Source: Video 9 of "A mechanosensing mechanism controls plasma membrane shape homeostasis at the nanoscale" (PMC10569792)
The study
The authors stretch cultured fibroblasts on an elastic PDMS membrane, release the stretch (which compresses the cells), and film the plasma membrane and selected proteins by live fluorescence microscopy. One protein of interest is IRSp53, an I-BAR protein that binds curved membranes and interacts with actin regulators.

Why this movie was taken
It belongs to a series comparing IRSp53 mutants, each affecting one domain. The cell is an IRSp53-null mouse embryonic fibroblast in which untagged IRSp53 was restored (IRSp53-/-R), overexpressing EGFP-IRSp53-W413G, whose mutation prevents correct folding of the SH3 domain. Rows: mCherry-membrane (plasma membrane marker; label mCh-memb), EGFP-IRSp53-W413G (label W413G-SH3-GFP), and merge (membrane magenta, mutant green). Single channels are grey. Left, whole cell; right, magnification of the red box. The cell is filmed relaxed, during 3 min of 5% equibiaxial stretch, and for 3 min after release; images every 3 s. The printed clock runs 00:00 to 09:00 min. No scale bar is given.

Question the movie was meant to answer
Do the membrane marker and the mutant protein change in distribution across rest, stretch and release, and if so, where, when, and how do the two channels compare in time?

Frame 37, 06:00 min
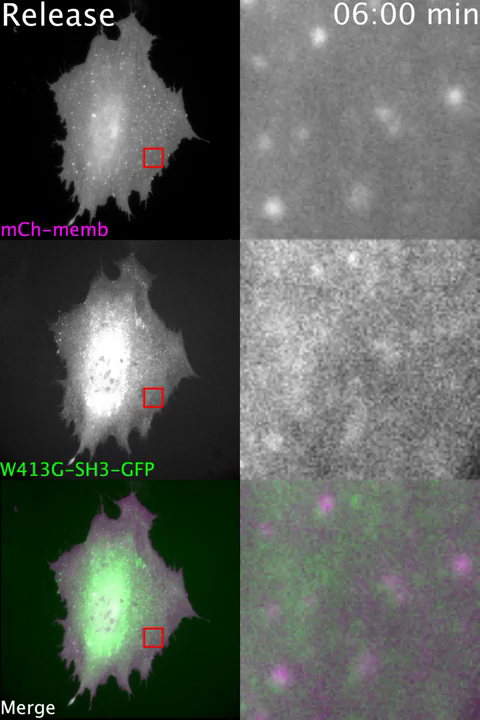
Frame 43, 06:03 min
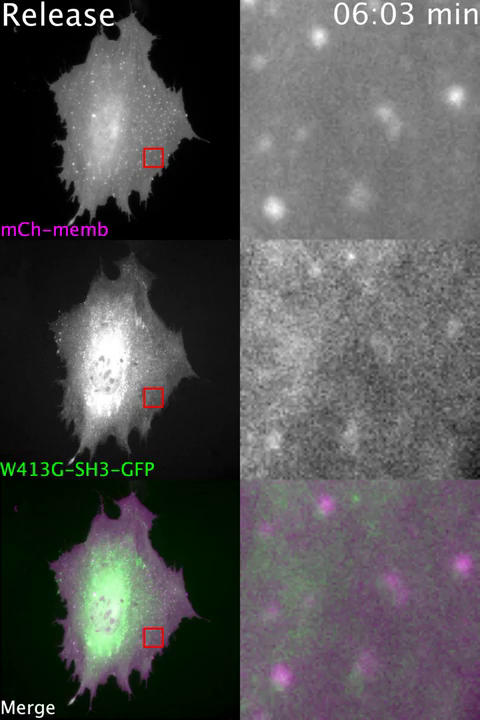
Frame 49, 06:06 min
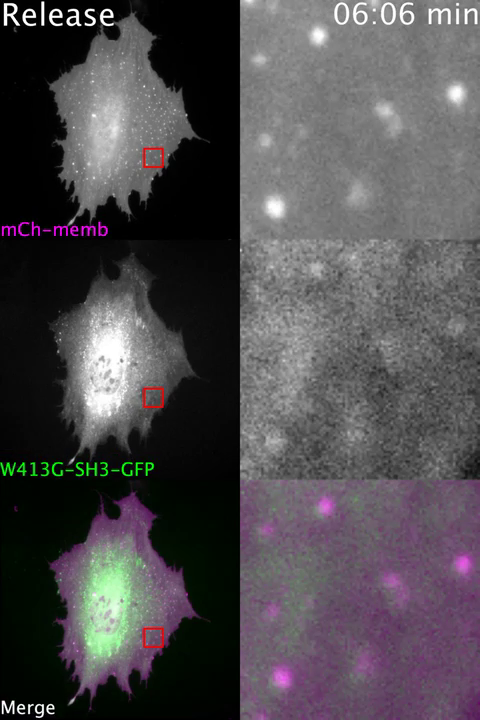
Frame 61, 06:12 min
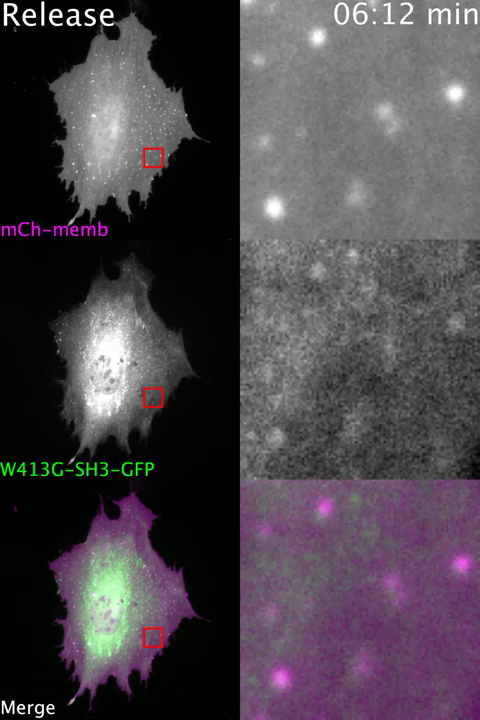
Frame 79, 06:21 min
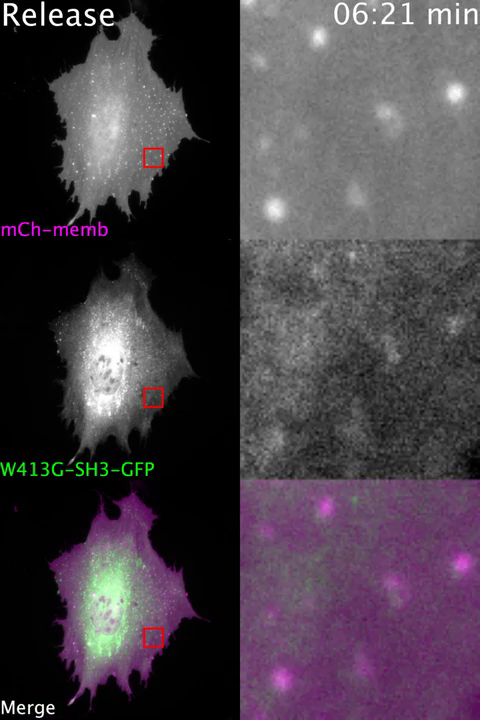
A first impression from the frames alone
One bud tightens while others blur: buds may lie on opposite cell surfaces. Seen: at 06:00-06:12 the side-tip bud is bright and compact, while the slow-fading bud is broad and diffuse. By about 08:18-08:54 the side-tip bud is dim and soft, but the slow-fading bud is a compact round spot. The notes read the difference as uneven resorption. Inference: if one bud lies on the dorsal and the other on the ventral surface, a slow focus drift would sharpen one and soften the other. Alternatively, the second bud really condenses from a shallow bulge into a tighter form as it matures. Established: reservoirs in other mouse fibroblasts form on both surfaces (PMC4490354). The surface matters because an I-BAR domain should favour membrane bulging away from the cytoplasm.

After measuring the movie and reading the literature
Fading membrane buds change shape, not clearly focus
After a stretched cell is released, most buds in one magnified field grow longer as they fade while one dim bud becomes slightly rounder, and nothing measured requires the buds to lie on opposite faces of the cell.

The test that would decide which cell face each bud lies on, a z-stack or TIRF, does not exist for this cell, and actin was not imaged. What follows is about shape only, from one cell.

When a stretched fibroblast is released, spare membrane gathers into small buds that the cell then flattens. The first reader saw one bright bud soften while a dim neighbour tightened, and suggested opposite cell faces with drifting focus.

The softening is real. The side-tip bud loses about three quarters of its peak and its fitted width grows from 7.0 to 9.2 magnified pixels, more than dimming can fake. The tightening is slight: the slow bud is unchanged for about two minutes, then about 8% narrower, while its total signal falls by a third. It stands out partly because its neighbours have faded.

The change is mainly one of shape. Without a fitted model, the tip, tailed and top-left buds lengthen vertically, whereas the slow bud shortens vertically at constant horizontal width. Of seven trackable buds, six become more elongated and one, the slow bud, rounder; five of the six end roughly parallel. Pure defocus should broaden both axes equally. Some broadening of the tip and top-left buds is across the long axis too, so a small blur is not excluded. Edge sharpness shows no detectable change, though the pixels are coarse. A real refocus, at the start of Video 14, sharpens edge and buds together.

The mutant protein is enriched at the slow bud for the first 90 s, as at the others; afterwards it is not clearly above random positions. A ventral dent should exclude cytosol (inference), so this mildly favours an outward bud. The authors report that most spots are apical, while basal invaginations also form.

In other movies, opposite width trends in one field appeared in 1 of 5. Elongation during fading appeared in 12 of 14 tracked buds in four movies, but a shared direction in none of the three where buds clearly lengthen. Fading adds noise that may inflate elongation.

The source paper analyses intensity and lag; I found no shape measurement. One supplementary panel shows this very field first and last, shapes included, without comment in its legend. The nearest earlier paper, PMC4490354, already mentions dynamic reservoir rearrangements during resorption. What is left is a small set of shape numbers: uneven flattening near the resolution limit, cause untested, and no evidence that requires two surfaces.

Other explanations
(1) Opposite surfaces plus focus drift, about 7%. The deciding test (z-stack or TIRF) cannot be run. For: dorsal and ventral reservoirs exist in MEFs (PMC4490354); tip and top-left show some two-axis broadening. Against: most widening is along y and the tailed bud's x width does not grow; slow-bud x width does not shrink; no detectable edge defocus, a coarse test; slow bud gains GFP to 90 s like the others, whereas a ventral dent should displace cytosol (inference; not significant at 90-150 s); a real focus change, Video 14's first seconds, visibly sharpens edge and buds together; authors report most spots are apical evaginations. A ventral slow bud without focus drift is not excluded.
(2) True condensation, about 6%. For: slow-bud major sigma 10.7 -> 8.8 late. Against: x width unchanged, signal falls, late onset.
(3) Fading neighbours under fixed display make a nearly unchanged bud stand out, about 15%. For: its amplitude falls 20%, others about 70%. Against: rounding exceeds bootstrap error.
(4) Motion blur: unlikely, about 2%; the slow bud rounds in the same frames.

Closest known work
PMC4490354 (passages opened) is nearest. Same: MEFs, stretch release, reservoirs on both surfaces, 'dynamic reservoir rearrangements that occurred during their resorption', tubules growing from reservoirs after larger stretch. Left as new: only per-bud shape numbers in one W413G cell, with a common direction. PMC10569792 (source, opened): same buds, intensity only. PMC9579038 and PMC6385187 appeared only in search results, on filopodia.

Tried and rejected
A shared direction as a general rule: rejected, 0 of 3 other movies. Whole-cell panel for bud widths: too coarse. Per-frame fit errors ignore interpolation, replaced by bootstrap and moments. GFP without the 7-px channel offset gave misleading values; redone. The first GFP null used one window for all times; replaced by time-matched nulls. Median-normalised edge sharpness replaced by slope/step. Starting width or brightness does not predict the width trend: 34 buds, 14 widen >5%, 13 narrow >5%, rho 0.14 and 0.18; short, faint tracks are included.

